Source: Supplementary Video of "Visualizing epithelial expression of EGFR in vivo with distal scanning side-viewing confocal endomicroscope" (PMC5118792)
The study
The authors build a 4.2 mm side-viewing confocal endomicroscope with a MEMS scanning mirror in its tip, and use it with a fluorescent peptide against EGFR in the colon of living, anaesthetised CPC;Apc mice, which spontaneously develop colonic adenomas.

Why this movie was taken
It shows live imaging while the probe is moved from an adenoma to normal colonic mucosa. About 90 min earlier the mouse received an intraperitoneal injection of QRH*-Cy5.5, a near-infrared-labelled peptide specific for domain 2 of EGFR. Single greyscale panel; brightness is Cy5.5 fluorescence (660 nm excitation, 696-736 nm collected). Each frame is an optical section in one plane, about 100 µm below the mucosal surface, at 5 frames per second (real-time playback and absence of cuts are not confirmed). Frames are 400 x 400 pixels, stated as 300 x 300 µm (about 0.75 µm per pixel; elsewhere the field is given as 300 x 400 µm). No clock, scale bar or labels; the frame where the tissue changes is not given. Whole-field shifts may come from probe or animal motion.

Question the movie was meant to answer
How do the pattern and intensity of peptide fluorescence compare between the tissue regions the probe passes over?

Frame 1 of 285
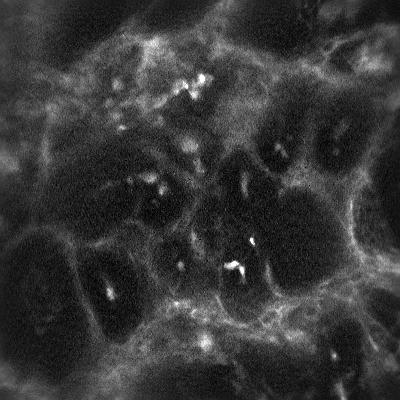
The mouse colon lining is a sheet of epithelium folded into crypts, tubular glands that an optical section about 100 µm down cuts across as rings of cells around a narrow lumen. Lamina propria, with its capillaries, fibroblasts and immune cells, fills the space between them. Stem cells near the crypt base normally renew the epithelium, and EGFR, held mostly on basolateral membranes, helps drive that proliferation. In CPC;Apc mice, Apc loss leaves Wnt signalling switched on and adenomas form, often with raised EGFR. QRH*-Cy5.5 has had about 90 minutes to spread from the peritoneum through the circulation and bind; the probe will now compare tissue regions.

The glands here look dysplastic, fitting a start in adenoma: they differ in size and outline, some roughly 50 µm across and others larger, and they are unevenly packed. Peptide signal is strongest in the stroma and along gland borders, while most epithelial walls stay dark and individual cells are not outlined. Several glands hold a bright spot or slit near the centre, probably a lumen with peptide in mucus or shed cells. The border signal could be basal EGFR binding, but unbound peptide in the interstitium, or uptake by stromal cells, would look similar, so brightness alone does not measure receptor.

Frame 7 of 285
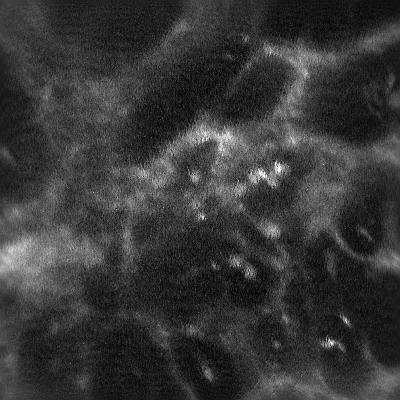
The mucosa slid almost as one piece under the probe, with no sign that its cells or their labelling changed. The same cluster of bright spots, the gland borders and the luminal slits keep their arrangement but have moved by roughly 90 µm. Distances between widely separated features changed by up to about a tenth, so the soft wall was probably sheared a little, although distortion across the scanned field could do the same. Nearly all of the shift came in a fraction of a second after a still period, far too fast for growth or cell migration. Probe movement is the likeliest cause, though a breath or a contraction of the colon wall could do the same.

The luminal signals travelled with their own glands, which fits material held inside the crypt rather than loose debris drifting past.

The newly exposed neighbouring glands are still large and irregular, two of them separated by only a thin septum, so the view is probably still adenoma. Peptide signal again lies mainly in stroma, including a broad, diffuse patch beside the glands, while their epithelium stays dark. That patch could be interstitial or vascular peptide, or stroma cut obliquely, rather than more EGFR.

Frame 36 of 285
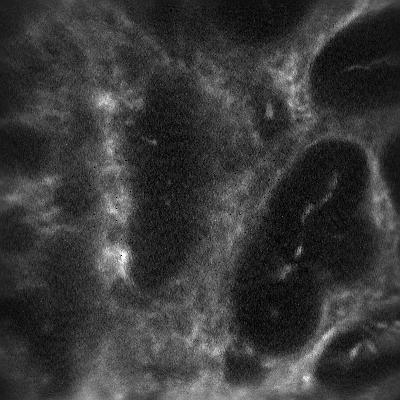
The probe has moved in quick steps, with pauses between them, onto glands that look more clearly adenomatous. One is about 170 µm long and 100 µm wide, far larger than a normal mouse crypt cut across. Its lumen is pressed into a winding slit, with roughly 30-50 µm of epithelium on either side. Tall, crowded cells in enlarged, folded or branching glands would give this shape, as Apc-deficient growth commonly does, although an oblique cut could exaggerate it. The gland kept its outline and luminal pattern while it shifted, so its tissue was not remodelling.

The luminal signal now traces thin, continuous lines along the slits, which strengthens the case for peptide in mucus or on apical surfaces. The thick epithelium stays dark, while lamina propria is brighter, including a beaded septum that may hold vessels or peptide-laden stromal cells. Here, then, peptide mostly outlines the glands, and strong EGFR labelling within their epithelium is not evident.

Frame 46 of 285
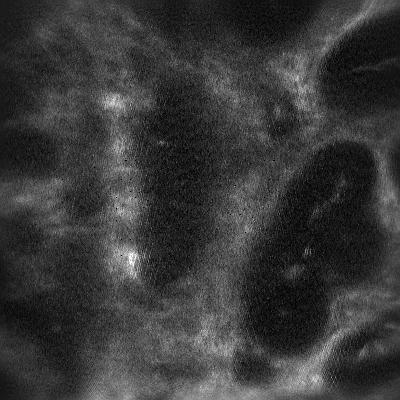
The glands did not visibly change over these roughly two seconds. They drifted together by only 6-8 µm while keeping their outlines and spacing, so the probe is still resting on the same probable adenoma. The fainter luminal lines in the current frame do not mean that peptide was lost: the lines stayed sharp until just before, and stroma and lumens then softened together as the tissue moved during the scan.

The pause does show that the labelled material is held in place. Luminal peptide kept its shape within each slit, as it would if lodged in mucus or attached to apical surfaces. The bright beads in the septum also kept their pattern rather than streaming or flickering, which argues against passing labelled blood cells. Peptide held by stromal cells or matrix is more likely, although steadily filled capillaries could look the same. The thick epithelium remains dark, so this field still shows no clear EGFR labelling of its cells.

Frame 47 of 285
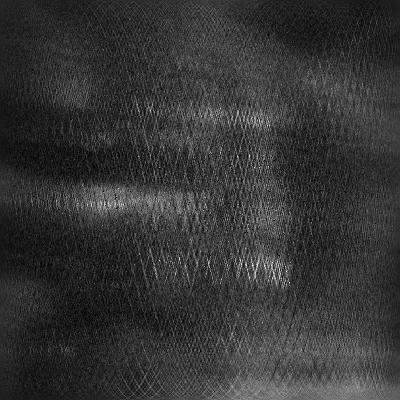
The mucosa is sliding quickly under the probe, ending the pause, and nothing suggests that its cells or their peptide changed. The two brightest beads of the stromal septum are each drawn into parallel trails about 100-120 µm long, running across the septum toward where the large slit-lumened gland had been, while a brighter streak between them comes from stroma just arriving. At 5 frames per second this is at least about 0.5 mm/s, far beyond cell migration. The tissue moves in the same sense as in the earlier steps, none of which sprang back, so a push of the probe is more likely than a breath or a smooth-muscle contraction, which would be expected to let the wall return.

The beads stay roughly 120 µm apart along the septum, so the lamina propria seems to travel with little stretch in that direction, and its peptide stays with it. The weaker contrast comes from the same fluorescence being spread along the path during the scan, not from peptide release. Gland borders and lumens cannot be read here, so this moment says nothing about EGFR or whether normal mucosa is near.

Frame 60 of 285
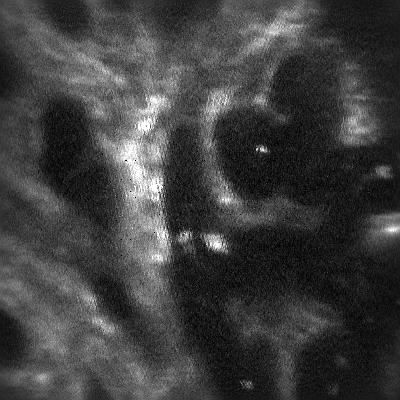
The probe has reached a stroma-rich part of the mucosa, where peptide is held more broadly in the lamina propria than among the last glands. After resting for about a second on the beaded septum and its neighbours, it moved in a quick step of roughly 140 µm. A large gland with one luminal spot, and two bright beads beside it, were carried along together, so this is new territory rather than new labelling.

That gland is about 95-115 µm across, with an infolding at its border and dark, thick epithelium, so adenoma remains likely. Beyond it lies a bright, patchy stromal band 35-45 µm wide and fibrous-looking strands around long dark profiles, perhaps glands cut obliquely. This could be a fibrovascular core or the lesion's edge, but no regular crypt array shows normal mucosa yet. The extra brightness may reflect more stroma in the section, leakier vessels or peptide-retaining cells, so it is not evidence of more epithelial EGFR.

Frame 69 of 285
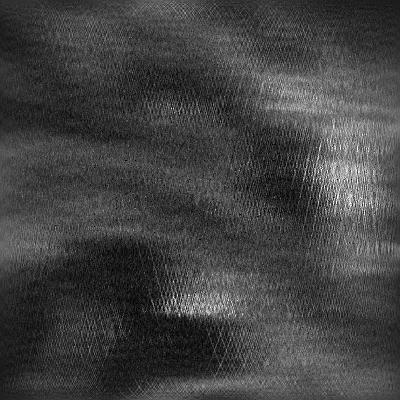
The lamina propria held its peptide in a fixed pattern for a little over a second, then the mucosa was swept quickly under the probe. During the rest, the bright stromal band resolved into elongated, branching bodies, one about 30 by 10 µm, among weaker signal with small dark gaps. That suggests peptide held by stromal cells or along vessels and matrix, with unlabelled cells probably filling some gaps. A narrow dark profile, probably another gland cut lengthwise, separates this band from the large gland, whose own rim splits into two strands about 7-9 µm apart. These could be capillary walls or layers of the fibroblast sheath around the gland. The gland's epithelium stayed dark, so epithelial EGFR labelling is still not evident.

The pattern then vanished within about 0.4 s, far too fast for peptide to unbind or cells to move. Probe movement is the likeliest cause, smearing stroma and dark, gland-sized areas together during the scan. Signal is thus spread rather than lost, and adenoma and normal mucosa cannot be told apart here.

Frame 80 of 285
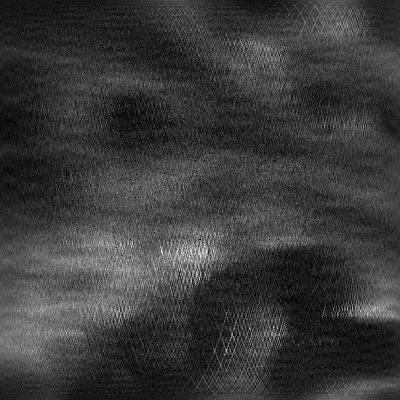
The probe stepped onto a border within the mucosa, rested there for a little over a second, and then slid on. A cluster of large glands lies on one side. One is lobed and about 120 µm across, with stroma wedged into its notch and two tiny fixed lumen spots, as expected if it is folding or branching, so adenoma still fits. Fibrous-looking lamina propria about 70 µm wide arches around it, probably matrix and fibroblasts bent around a growing lesion. Beyond lie smaller, scattered dark profiles, some about 30 by 45 µm. These could be near-normal crypts, gland tips or unlabelled vessels, and their spacing is too irregular to call normal mucosa.

Peptide stayed in the stroma, including a septum with cell-sized dark gaps, while the epithelium remained dark. Stroma and glands then moved about 70 µm together within 0.4 s, most likely from probe movement, so the current blur does not mean that peptide was lost.

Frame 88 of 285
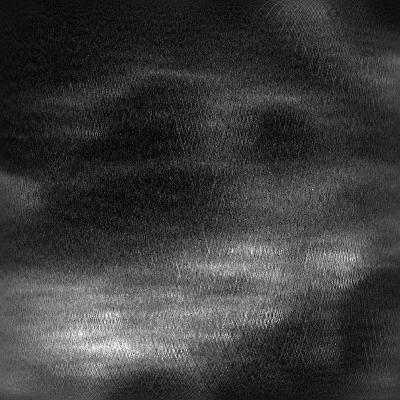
The lamina propria held its peptide in a fixed pattern for roughly a second, then the mucosa slid about 90 µm under the probe within 0.6 s, fastest at the end. That again fits probe movement, and the blurred stroma does not mean peptide was lost.

The rest helps identify one of the smaller dark profiles. It is round, about 50 µm across, with a faint fixed spot near its centre, and a neighbour holds a short bright slit. Both look like lumens, so these are probably glands rather than the vessels I allowed for earlier. Weakly labelled stroma rings the round gland, perhaps fibroblasts and matrix around the crypt. Its size and shape would suit a near-normal crypt, but a small adenomatous gland or a gland tip would look similar.

On the other side, large crowded glands remain separated by brighter stroma, with fine strands following one gland's shoulder. Peptide is thus uneven within the lamina propria, while epithelium on both sides stays dark, giving no clear contrast in epithelial EGFR.

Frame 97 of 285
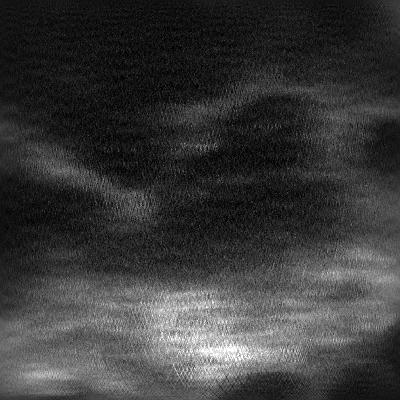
The lamina propria holds its peptide in a broad meshwork here, roughly 100 µm wide, between two groups of glands. During about a second of near rest, strands and short bodies kept their arrangement around dark gaps, including one about 20 by 14 µm. Peptide is probably held on matrix or by stromal cells, with unlabelled cells in the small gaps and perhaps a vessel cleared of peptide in the larger one.

On one side, rounded gland ends press into this stroma, leaving septa only about 10 µm wide. On the other, a gland about 75 µm across has a fixed luminal slit some 25 µm long, and a thin septum parts it from a longer, dark neighbour. Such crowding favours adenoma, though oblique cuts could exaggerate it; the round 50 µm profile nearby still could be a normal crypt. Epithelium stays dark throughout.

Glands and stroma then slid together by about 50 µm in 0.6 s, most likely under the moving probe, so the lost detail is blur.

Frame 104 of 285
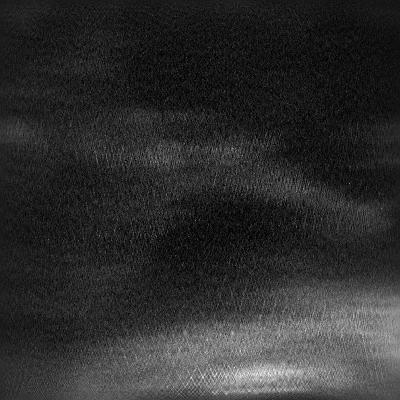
The lamina propria still held its peptide in place: once the mucosa settled, the meshwork came back into sharp detail for about a second, supporting blur rather than peptide loss in the last slide. Bright strands loop around dark gaps roughly cell-sized or a little larger, as if peptide lies on matrix, at cell edges or in interstitial fluid between unlabelled cells. Nothing streamed through the mesh, so flow in vessels was not visible.

Between the crowded glands, stroma forms a septum that widens to about 20 µm at a junction, then continues as a thin strand around a gland with a slit-like lumen. Stroma filling the corner where several rounded glands press together would give this shape. Tiny bright spots stayed fixed within neighbouring dark glands, probably marking lumens; their epithelium remains dark, so adenoma still fits better than a regular crypt array.

Septum and meshwork then slid together, probably by more than 100 µm in 0.4 s, most likely under the moving probe. The present dimness cannot be read as normal mucosa or lower EGFR.

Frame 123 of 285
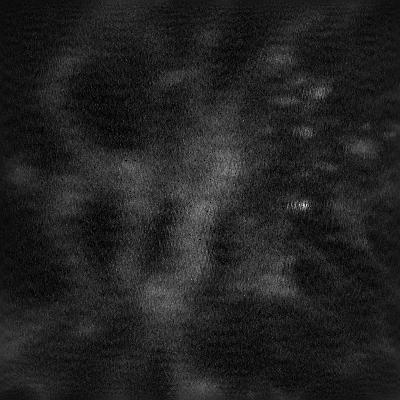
The lamina propria changes from the broad peptide-holding meshwork to thin branching strands, then to wider septa around smaller gland-like profiles, because the mucosa slid in two quick steps of about 130 and 140 µm in the same direction. Probe movement remains the likeliest cause.

During the rest between steps, thin strands a few micrometres wide branched through dim tissue, probably capillaries or fibroblast and matrix sheaths around glands. Among them lay a cluster of compact signals, the brightest about 6 µm across and one about 20 µm long. They held their arrangement and travelled with the tissue, so they are unlikely to be flowing cells. Macrophages that took up peptide are possible, but so are labelled mucus or shed cells in lumens.

The newly exposed stroma surrounds a rounded profile whose dark interior is about 60 µm across, and narrower ones nearby. These could be smaller crypts or obliquely cut gland tips; motion blur hides lumens and epithelial labelling, so normal mucosa is not yet established.

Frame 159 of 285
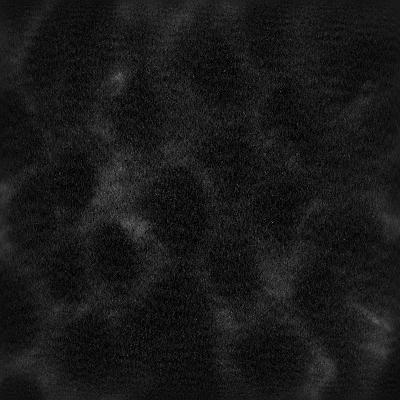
The probe has probably crossed from the peptide-rich stromal edge toward normal mucosa. Over about 7 s the tissue passed beneath it in moves of roughly 105, 180 and 110 µm, all in the same direction, and the bright lamina propria left the field.

When the motion paused, the ringed gland's interior, about 60 µm wide, came into focus; it stayed dark with no clear lumen. The compact signals beside it kept their positions, as expected of peptide held in cells or luminal material.

The current glands form a closer mesh, several with dark interiors about 40-65 µm wide, parted mostly by thin, weakly labelled septa. This suits near-normal crypts better than the earlier large lobed glands, though adenoma margin remains possible. Their dimness persists when the tissue is still, and bright stroma and dim tissue had shared one field, so a real regional drop in retained peptide is likely. Focus or probe contact may add to it. Since the loss is mainly stromal and epithelium stays dark, it does not show lower epithelial EGFR.

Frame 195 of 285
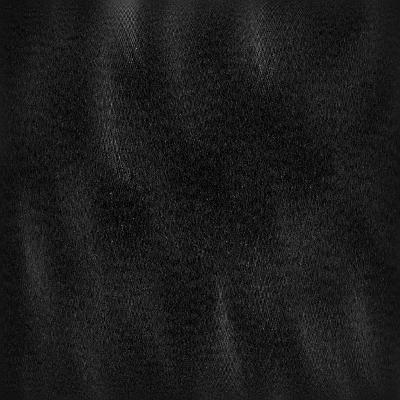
The probe has probably reached normal mucosa, where glands form a more regular honeycomb. Two further steps of about 130 µm in the same direction, each followed by rest, exposed round to oval glands with dark interiors mostly about 35-55 µm wide. Lamina propria fills the narrow gaps between them, with septa about 10 µm thick that broaden where several glands meet. This packing suits straight crypts cut across and strengthens the earlier reading, although some uneven spacing leaves the adenoma margin possible.

Peptide stays mainly in septa and their junctions, probably in matrix, stromal cells or around capillaries. It held its pattern at rest and remained weaker than in the earlier stroma. The crypts show no clear luminal slits, perhaps because their lumens retain little peptide or it is too faint to detect. Their epithelium, like the adenoma's, stays dark.

The tissue then swept roughly perpendicular to its earlier path, drawing septal signals into curved trails up to about 90 µm long; probe movement is likeliest, so this blur is not peptide loss.

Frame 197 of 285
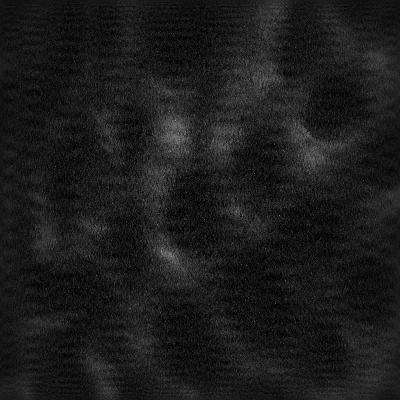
The mucosa is slowing beneath the probe, and its septal pattern is re-forming after the sweep, which supports reading the earlier trails as motion rather than peptide loss. Within 0.4 s the trails turned oblique, shortened to roughly 65-85 µm, then gathered into compact patches. Three patches lie within about 5-15 µm of where trails ended, so they are probably the same stroma now nearly at rest. They look brighter because their signal is less spread out; peptide could not plausibly have accumulated so fast.

These patches, roughly 20-25 µm across, lie where lamina propria widens between glands, with thinner septa curving around rounded dark interiors about 45-50 µm wide. This still suits near-normal crypts, although residual blur makes spacing uncertain and adenoma margin possible. A faint 25 µm streak beside one dark interior could be septum or a lumen. The epithelium remains dark, so there is still no clear EGFR labelling of crypt cells.

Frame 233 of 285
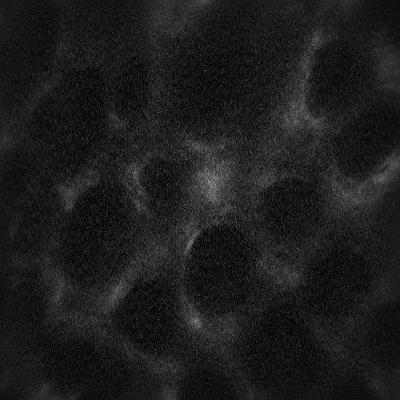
The probe is resting on a mucosa that looks near normal, where round to oval crypts sit in a honeycomb of lamina propria. After the sweep the crypts settled by some 20 µm over about 2 s and then held nearly still for a few seconds. A short shift of roughly 10-15 µm within about 0.4 s followed, and further small movements after it, unlike the earlier large steps. They did not move as one piece: over the last 4 s one crypt travelled about 30 µm while another moved only about 12 µm, and two septal signals beside the central crypt went from roughly 95 to 107 µm apart. The wall was probably stretched or sheared, or the section shifted in depth or tilt as a breath, smooth-muscle contraction or probe pressure changed its contact.

Either would explain why crypts on one side became better defined and sharper rims appeared around the time of the short shift. These rims could be peptide in pericryptal fibroblasts, capillaries or basal EGFR; binding in seconds is unlikely.

The central crypt's dark interior measures about 48 by 65 µm. The 25 µm streak now lies where stroma meets several crypts, so it is septum rather than lumen. Crypt epithelium remains dark, with no clear lumens, and adenoma margin is not excluded.

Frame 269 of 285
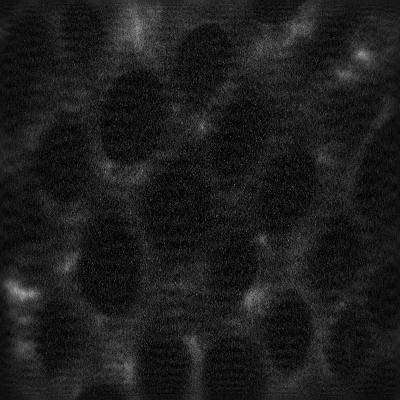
The probe has turned back, and crypts it crossed about 16 s earlier are returning to view. The tissue moved about 130 µm over roughly 7 s in short steps of some 30, 35 and 50 µm with rests of about a second between them, now opposite to the preceding sweep and partly opposite to the long crossing. The crypts now entering repeat an arrangement seen on that crossing: a large crypt, a smaller one with a bright septal patch beside it, and an upright septum between two neighbours. Their septa are about as faint as before, so the low signal belongs to this mucosa and is not a passing loss of probe contact.

These crypts were rounder on the first pass and are now mostly oval, about 35-45 by 55-75 µm, with many neighbouring centres 55-75 µm apart. Pressure or stretch has probably tilted the tubes relative to the section. The even packing strengthens the case for normal crypts. The crypt beside the other bright septal patch stayed about 65-70 µm from it, so the wall travelled with little distortion here.

Peptide remains faint in septa, except for a few compact signals, one about 25 µm long. They travelled with the tissue, so stromal cells or vessel segments are likelier than flowing blood. The central crypt's thin bright rim faded within about a second during a step, suggesting changed section depth rather than unbinding from EGFR. Crypt epithelium is still dark, but one crypt holds a faint fixed signal at its centre, probably its lumen.

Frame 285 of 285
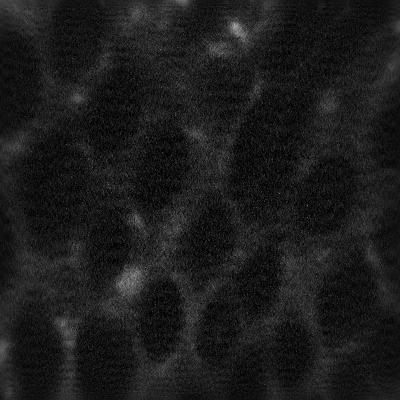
The probe ends on probable normal mucosa, where crypts form a fairly even array in thin, weakly labelled lamina propria. It covered about 95 µm in two quick steps, roughly 55 and 30 µm, around a one-second rest, continuing back over the strip it had crossed earlier. Much of this field therefore shows crypts already seen, now more oval and probably cut at a slightly different depth or tilt, although others at its edge are new. The bright septal patch, the neighbouring paired signals and the forked septum all moved almost equally, so the wall travelled nearly as one sheet and the peptide stayed put. The softer crypt borders during each step were blur.

One dark profile, about 50 by 80 µm, leans with its neighbours, so it is probably a crypt cut obliquely rather than a dysplastic gland. The crypt with the faint central signal still holds it, so near-normal lumens are not wholly unlabelled, only much dimmer than the adenoma's.

Across the movie, peptide went from brighter, broader stroma and labelled lumens around large, irregular glands to faint septa around regular crypts. More receptor, leakier adenoma vessels or slower clearance could each contribute, as could depth or contact. Epithelium stayed dark throughout, so this movie alone does not show higher EGFR on adenoma cells.

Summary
Colonic epithelium forms tubular crypts set in lamina propria. In CPC;Apc mice, loss of Apc keeps Wnt signalling on and adenomas grow. An EGFR peptide given intraperitoneally must reach the crypts through blood and interstitium before it can bind.

Times assume 5 frames per second in real time. At 0-9 s, glands were large, irregular and often slit-lumened, with dark epithelium, labelled stroma and bright luminal material, fitting adenoma. At about 12-24 s, broad, peptide-rich stroma lay beside large glands and some smaller ones, probably the lesion's edge. By about 32 s the stroma had dimmed and glands packed more closely. From about 39 to 57 s, oval crypts lay in a fairly even honeycomb with faint septa, probably normal mucosa.

For the first 38 s the mucosa passed beneath the probe in about 18 quick steps, all in the same sense and without springing back, some 2.5 mm in all. That favours an advancing probe over breathing or muscle contraction. The probe then swept sideways and turned back, so from about 50 s it re-imaged crypts seen at 34-38 s. Peptide kept its pattern whenever the tissue rested. The changes therefore reflect different places in the tissue; no growth or new binding was seen.

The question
The movie answers this partly. Probable adenoma shows brighter, broader and patchier stromal peptide around large, irregular glands, many with labelled lumens (frame 1). Probable normal mucosa shows weaker fluorescence, mainly in thin septa and a few compact spots around regular crypts with little or no luminal signal (frame 285). In sharp resting frames the field averages about 50-65 grey levels in the adenoma and its edge, and about 24-30 among the regular crypts. Detector offset is unknown and the tissue mix differs, so this is not a receptor ratio. Frames 123-159 cover the likely transition. Frames 47, 97 and 195 are too motion-blurred for a fair comparison of intensity.

The regional difference in pattern is clear, but its cause is not. The crypts crossed twice were about equally faint both times, so their dimness was not a passing loss of contact. Epithelium stays dark in both regions, so higher EGFR on adenoma cells is not shown. Perfusion, leakage, clearance, or lasting differences in depth or probe contact could contribute, and tissue identity rests on gland shape alone.

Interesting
Peptide marked stroma and gland borders more than epithelial walls. It may be interstitial, taken up by stromal cells, or bound to EGFR on basal epithelium or on stromal cells. By contrast, a claudin-1 peptide viewed with another side-viewing confocal endomicroscope, in implanted human adenoma organoids, stained individual epithelial cells strongly (PMC10854921). I am confident of the pattern but not its cause. A scrambled Cy5.5 peptide, blocking with unlabelled peptide, and EGFR, E-cadherin and collagen IV staining of the same site would help.

Several adenoma glands held bright luminal signal that moved with them (frame 1), while among near-normal crypts only one showed a faint central signal (frames 258-285). Dysplastic glands may leak peptide across their epithelium or trap it in mucus and shed cells; autofluorescence is possible too. I am moderately sure of the difference, less so of its meaning. Uninjected mice, an inert tracer of similar size, and mucin and tight-junction staining could test this.

Compact stromal signals, some cell-sized, held their positions in both regions (frame 285). They could be macrophages that took up peptide, or vessel segments. Being fixed over seconds is fairly certain; identity is a guess. F4/80 and CD31 staining, or an intravenous dextran, would separate them.

